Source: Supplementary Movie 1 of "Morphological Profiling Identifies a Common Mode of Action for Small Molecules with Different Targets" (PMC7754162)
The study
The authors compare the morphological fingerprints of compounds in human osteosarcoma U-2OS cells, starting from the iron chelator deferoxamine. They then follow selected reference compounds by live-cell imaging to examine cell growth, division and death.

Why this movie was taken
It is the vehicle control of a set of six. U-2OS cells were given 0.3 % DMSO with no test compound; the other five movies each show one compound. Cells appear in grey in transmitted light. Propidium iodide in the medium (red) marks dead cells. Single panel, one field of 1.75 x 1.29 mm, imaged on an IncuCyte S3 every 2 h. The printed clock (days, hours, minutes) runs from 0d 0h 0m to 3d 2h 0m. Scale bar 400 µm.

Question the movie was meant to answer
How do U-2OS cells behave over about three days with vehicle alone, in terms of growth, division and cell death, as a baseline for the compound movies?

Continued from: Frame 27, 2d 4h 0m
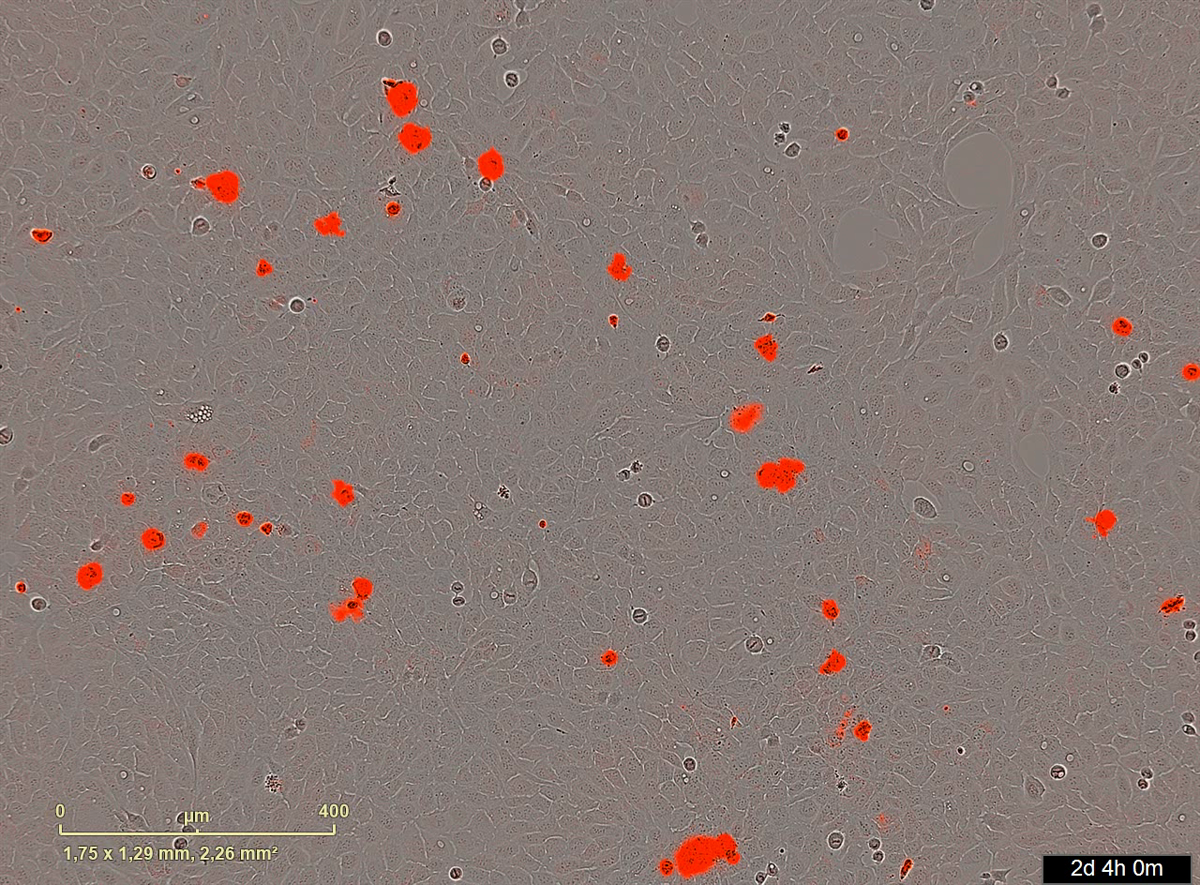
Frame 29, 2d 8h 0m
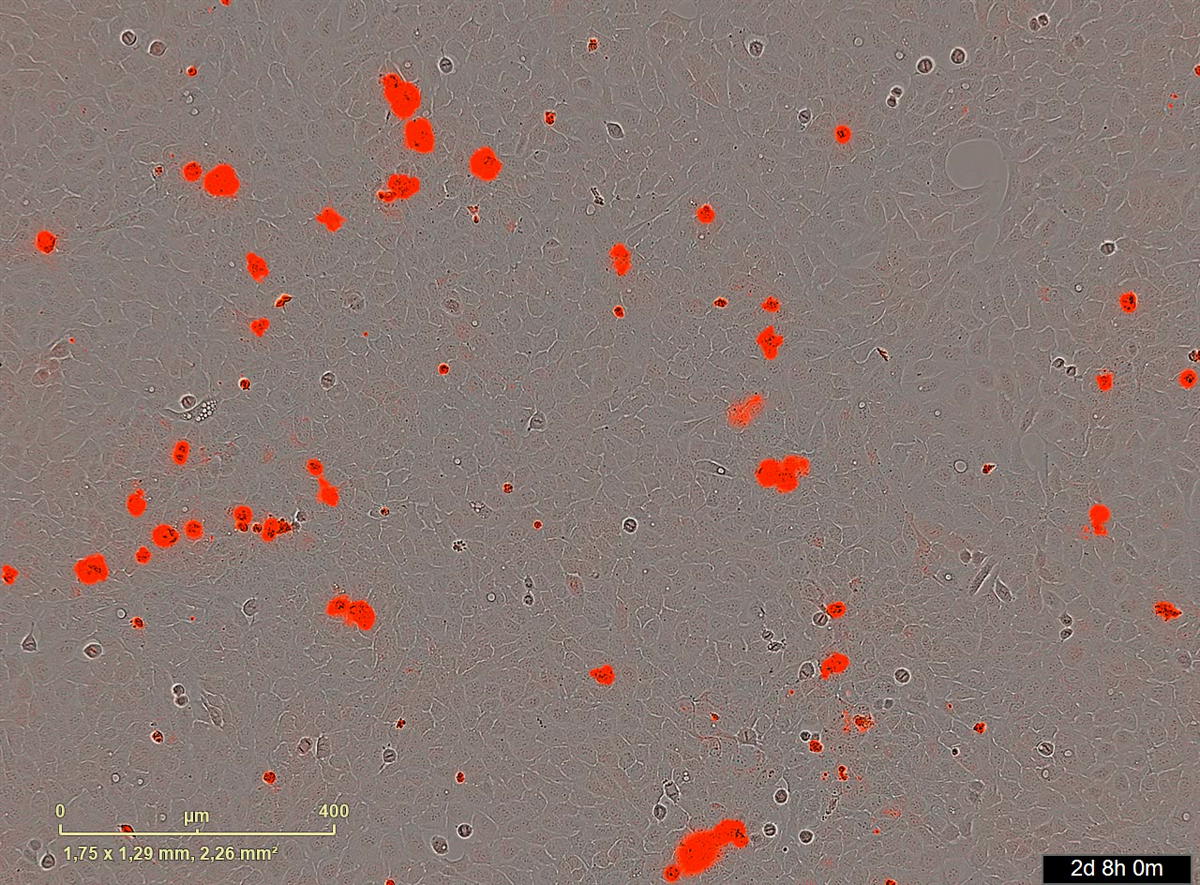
Death is now accelerating in a sheet that is still dividing. Propidium iodide-positive bodies rise from about 35 to roughly 55-60, including many small, compact ones that are probably recent deaths. On the left, three fragmented, unstained cells at 2d 6h are stained by 2d 8h, so part of the rise is membrane failure catching up with cells that had already broken up. Several deaths lie side by side there. Local crowding, or sister cells sharing a defect, could explain this, but chance is possible.

Rounded cells and pairs remain at about 40, many with metaphase-like bars, so more death has not meant less division. Nearby, a cell packed with large refractile vesicles stretches out and stays propidium iodide-negative while a probable metaphase cell sits against it. This cell has carried vesicles since about 0d 12h, and they have grown larger and more crowded since about 1d 12h, so its stress, if that is what it is, builds slowly without killing it.

Neighbours have closed the smaller upper gap, and most of the larger gap's lower extension, leaving its round part. One old central patch has dimmed and become diffuse, as others did.

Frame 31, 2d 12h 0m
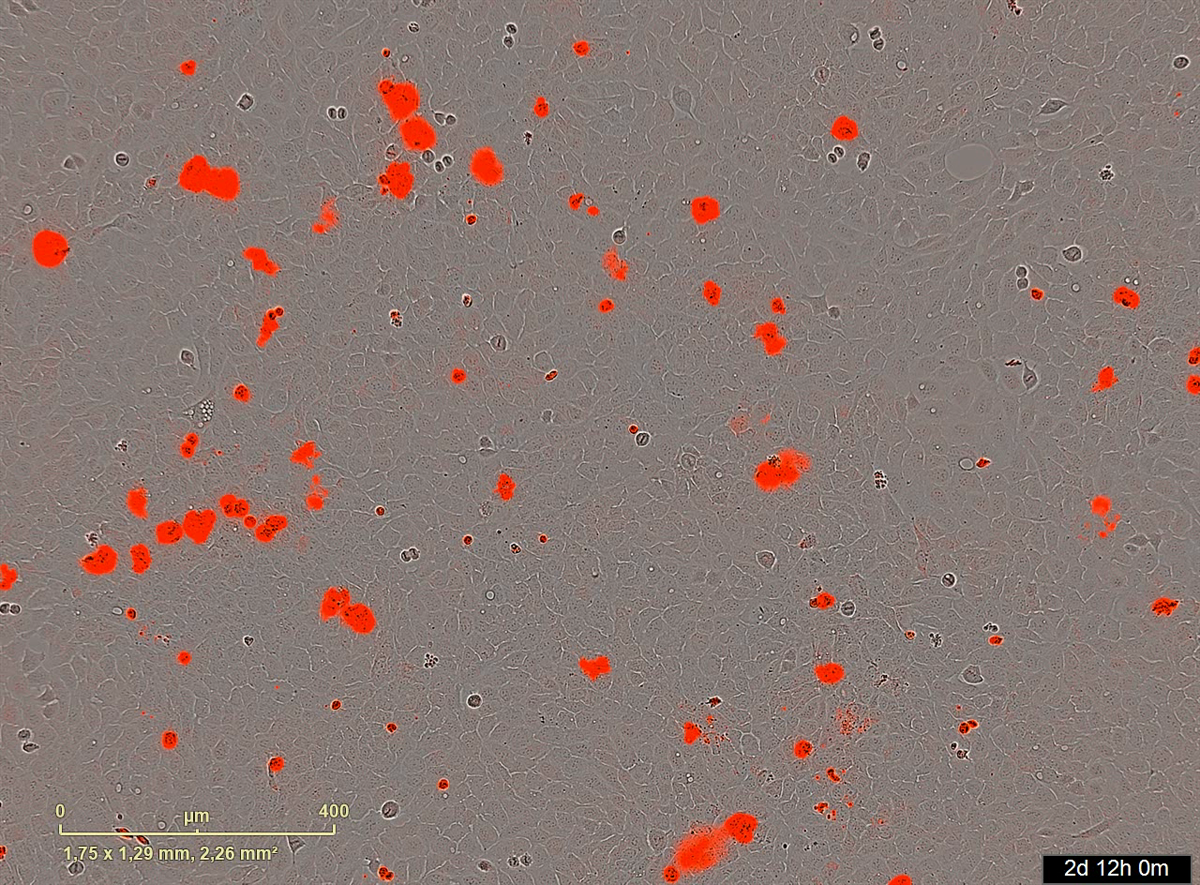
Death continues at about the pace of the previous four hours, while division persists. Propidium iodide-positive bodies rise from 55–60 to roughly 75; rounded cells and pairs number slightly under 40, about as before. A fragmented, unstained cell left of centre at 2d 8h is replaced by a stained remnant by 2d 10h, and new unstained fragments are scattered across the sheet, so more staining should follow. Vehicle alone does not explain the timing; nutrient depletion, crowding or accumulated mitotic errors are possible causes.

Several compact corpses broaden within two hours, including one at the left edge and one beside an older large body, probably as leaked nucleic acid spreads. The diffuse central patch has meanwhile nearly vanished, so signal is still being lost as well.

Neighbours have shrunk the upper gap to a smooth oval, roughly 70 by 50 µm. In epithelial sheets such inward-curving edges favour purse-string-like movement (PMC12527913), but crawling alone can also close gaps (PMC3053312), and this movie cannot separate them. The vesicle-packed cell remains propidium iodide-negative, and the metaphase cell beside it had left mitosis or moved away by 2d 10h.

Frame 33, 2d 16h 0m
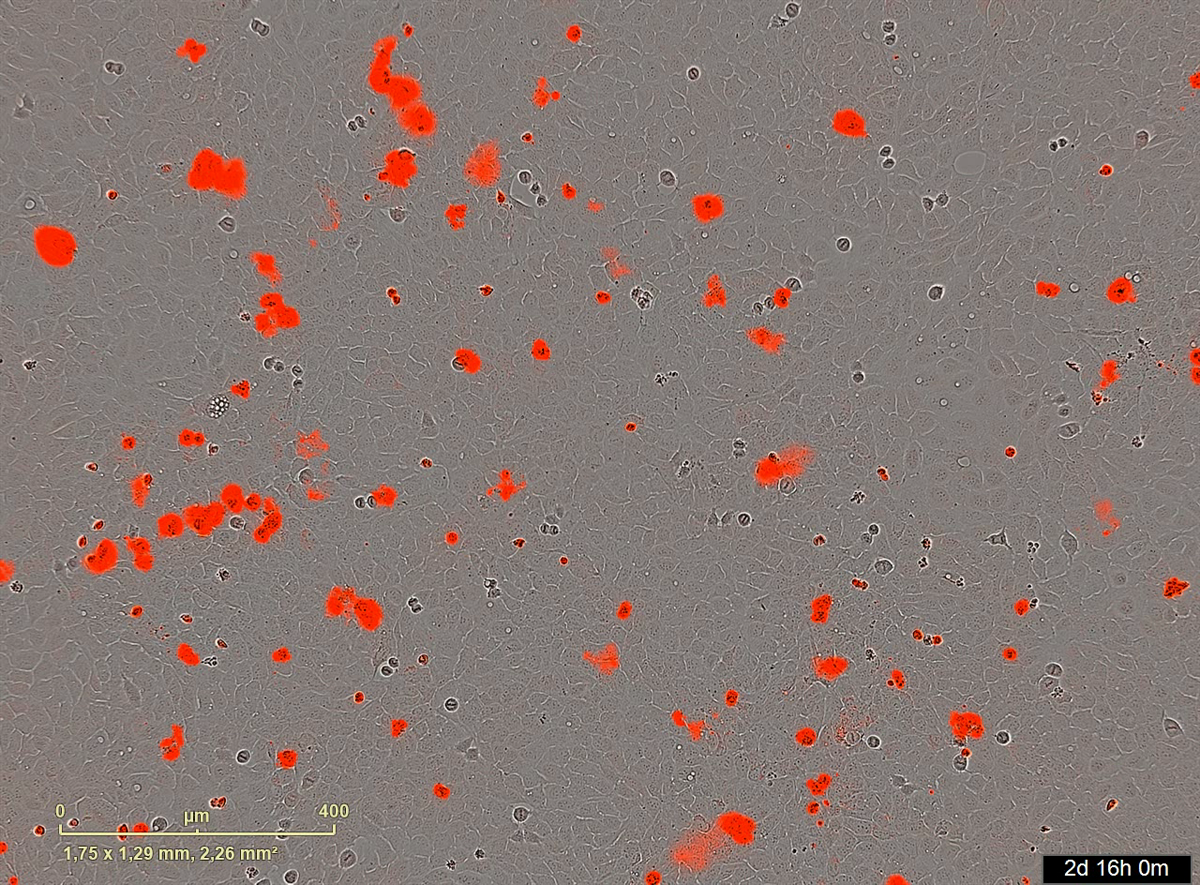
Cell death keeps building, but dividing cells have not become scarcer, so this crowded vehicle culture still shows no general arrest. Propidium iodide-positive bodies rise from roughly 75 to 85-90 or slightly more, while rounded cells and pairs reach about 45-50, many with metaphase-like bars.

Left of centre, a compact corpse broadens between 2d 12h and 2d 14h, probably by leaking nucleic acid. By 2d 16h a barred, probably mitotic cell lies directly against it, so nearby death does not prevent mitosis. New clusters of largely unstained fragments, especially right of centre and below, suggest that more membrane failure will follow. Meanwhile, older patches near the top and bottom become grainy or diffuse, so clearance or dispersal still offsets the signal.

The vesicle-packed cell retracts from a stretched shape to a compact ball by 2d 16h. It excludes propidium iodide; weakened adhesion or early death is possible, as is mitotic rounding. Neighbours continue to close the upper oval gap, now only about 40 by 30 µm.

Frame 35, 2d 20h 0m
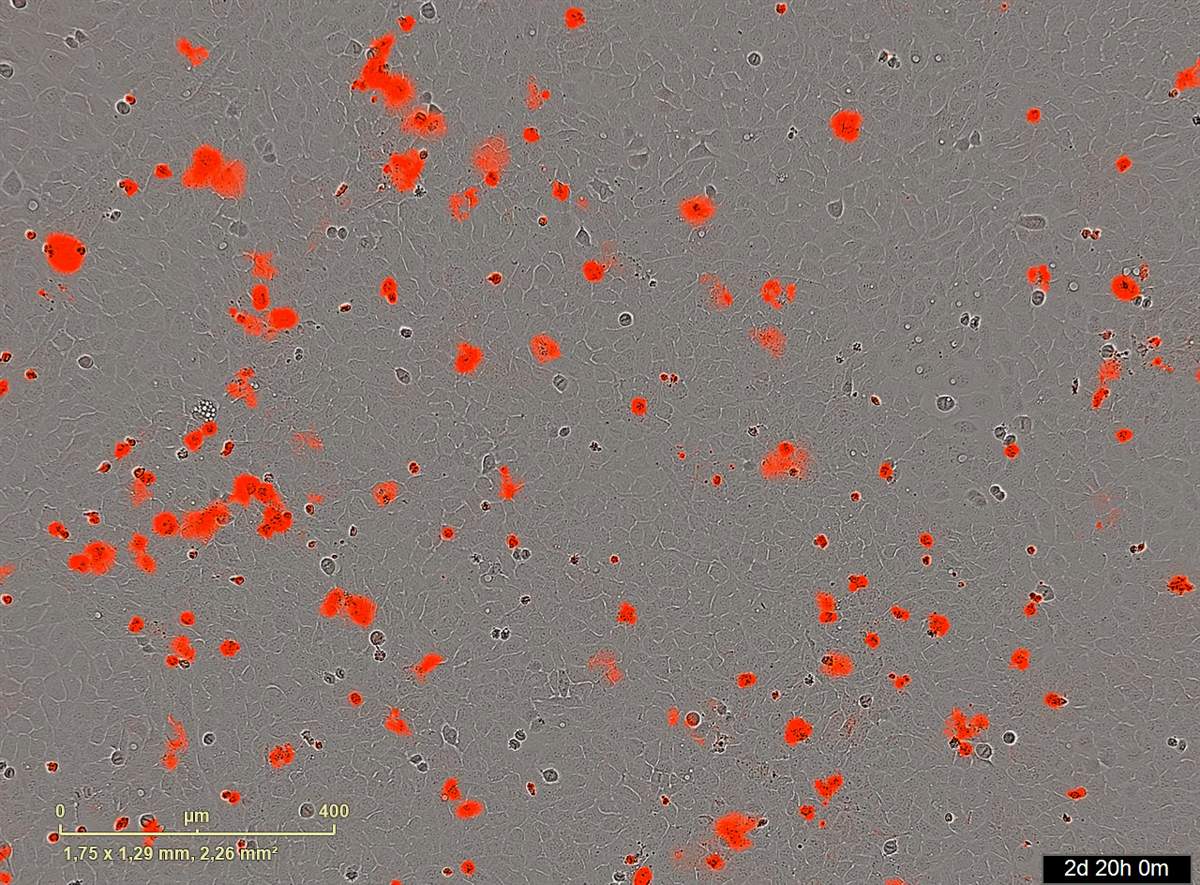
Death is now gaining faster than before, while division holds steady. Propidium iodide-positive bodies rise from 85-90 or slightly more to roughly 120-130, many of them small, recently permeabilised corpses spread across the sheet. Rounded cells and pairs stay at about 40-45, some with metaphase-like bars. In the crowded cluster left of centre, three fragmented, unstained cells at 2d 18h are replaced by compact stained remnants at 2d 20h, again fitting apoptosis with secondary membrane failure. Right of the upper centre, a lobed, unstained cell at 2d 16h is gone by 2d 18h, and a trail of unstained specks lies near its place at 2d 20h. I cannot tie the two together, but specks like these suggest that some deaths scatter into debris too small to be counted as stained bodies.

The barred cell against the broad corpse is gone by 2d 18h, having finished mitosis or moved. The vesicle-packed cell has stayed a propidium iodide-negative ball for four hours; mitotic rounding is now less likely than prolonged stress or weakened adhesion. Older patches, notably at the bottom, keep fading. I can no longer distinguish the upper oval gap, which neighbours have probably sealed.

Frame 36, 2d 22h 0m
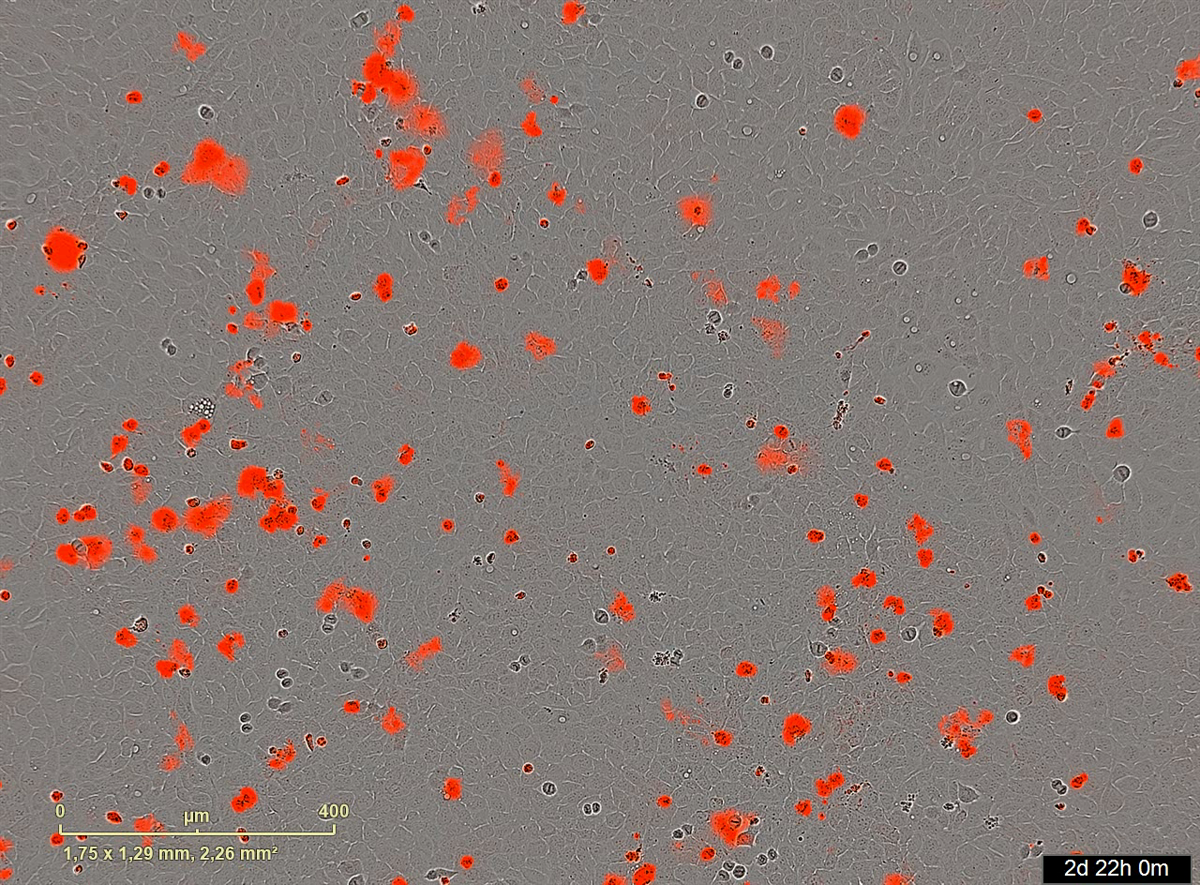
Death and division continue side by side, and neither shows a clear sign of easing. Propidium iodide-positive bodies reach about 140 or more, and the total stained area grows by roughly an eighth in two hours as new corpses stain and older ones spread, while rounded cells and tight pairs hold at about 40-45. At lower left, several fresh daughter pairs appear together, and a pair tight at 2d 20h is probably the flatter pair now in the same place. Two barred, probably metaphase cells overlap broad stained corpses, one at far left and one near the bottom, so mitosis still tolerates nearby debris even at this density.

Death still runs in the same order. At lower left, an unstained fragmented cell becomes stained within two hours, while new unstained fragments appear at centre and right, so more staining should follow. A compact body on the right becomes a broader patch, probably as nucleic acid leaks, whereas the large upper-left patch dims. The vesicle-packed cell loses its round outline but remains propidium iodide-negative, so its membrane still appears intact; respreading or early breakup is possible.

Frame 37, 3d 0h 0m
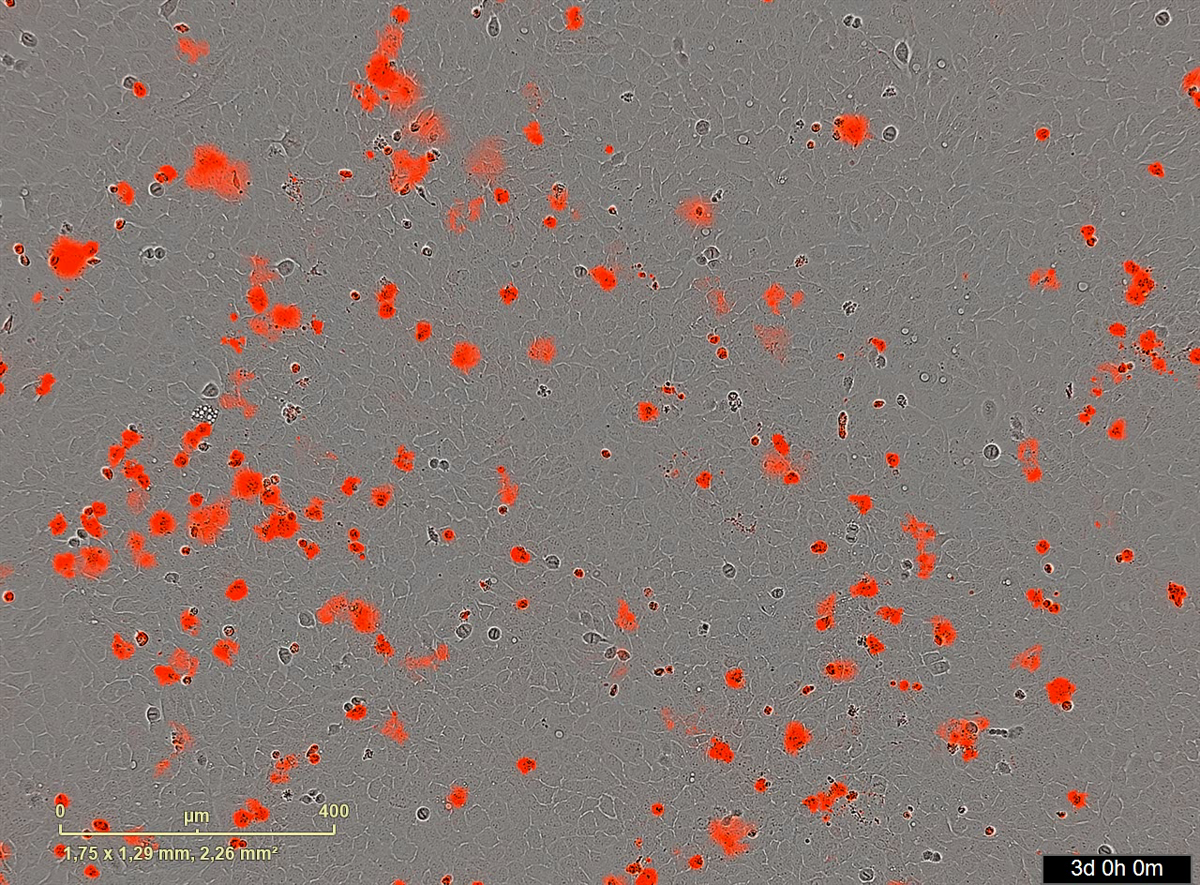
Division and death are still proceeding together, and division now shows a likely completion right beside the dead. At far left, the barred cell lodged between two broad propidium iodide-stained corpses is gone, and a tight, unstained pair lies just above that spot. These are probably its daughters, so neither contact with corpses nor crowding blocked anaphase there. Rounded cells and pairs remain near 40, while stained bodies rise slightly, to perhaps 140-150.

Death mostly matures rather than surges. In the left-hand region, two broken-up, faintly stained cells become strongly stained bodies, as expected when membrane failure follows apoptotic fragmentation. Nearby compact corpses broaden into irregular patches, probably by leaking nucleic acid, while a newly fragmented cell appears with only partial staining.

The vesicle-packed cell has spread slightly wider and still excludes propidium iodide. This weakens my suggestion of early breakup and favours a stressed but intact cell, with vesicles that could be vacuoles or lipid droplets.

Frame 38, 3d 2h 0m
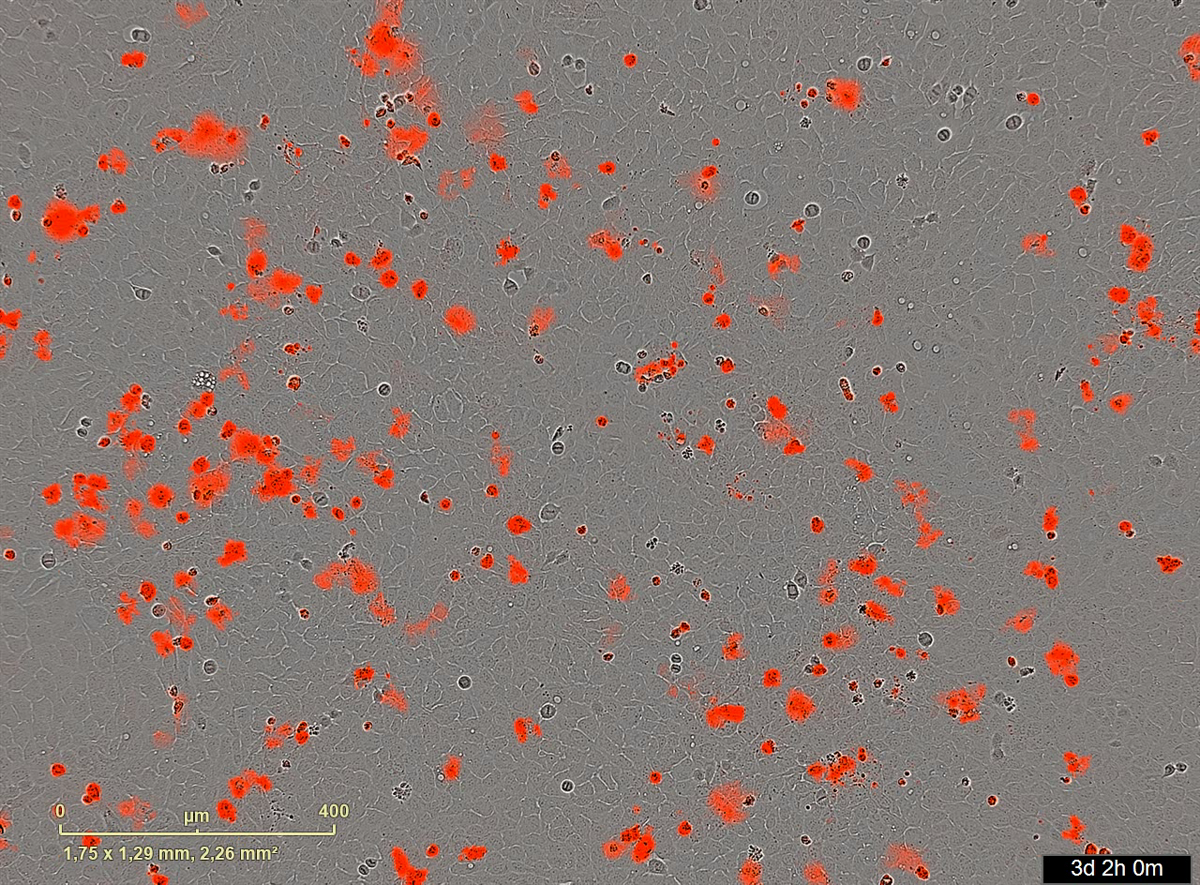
The population ends the movie still cycling in a confluent sheet, while death accumulates among the dividing cells. Rounded cells and pairs number about 45, as before. In the left-hand region, at least three flat cells have rounded up within two hours, each with a probable metaphase bar, and two earlier tight pairs are no longer round. They have probably respread as daughters, though stain partly obscures the pair between the corpses.

Propidium iodide-positive bodies reach perhaps 150-160. Below the vesicle-packed cell's level to its right, a fragmented, partly stained cell becomes a strongly stained body, while a new unstained fragmented cell appears nearby, again fitting apoptosis before membrane failure. Several compact corpses spread into paler, grainy patches, probably by losing nucleic acid. The vesicle-packed cell still excludes the dye.

If this is the vehicle control, the baseline is sustained proliferation to confluence with little early death and a marked rise after two days, so late staining in compound movies cannot automatically be attributed to the compound.

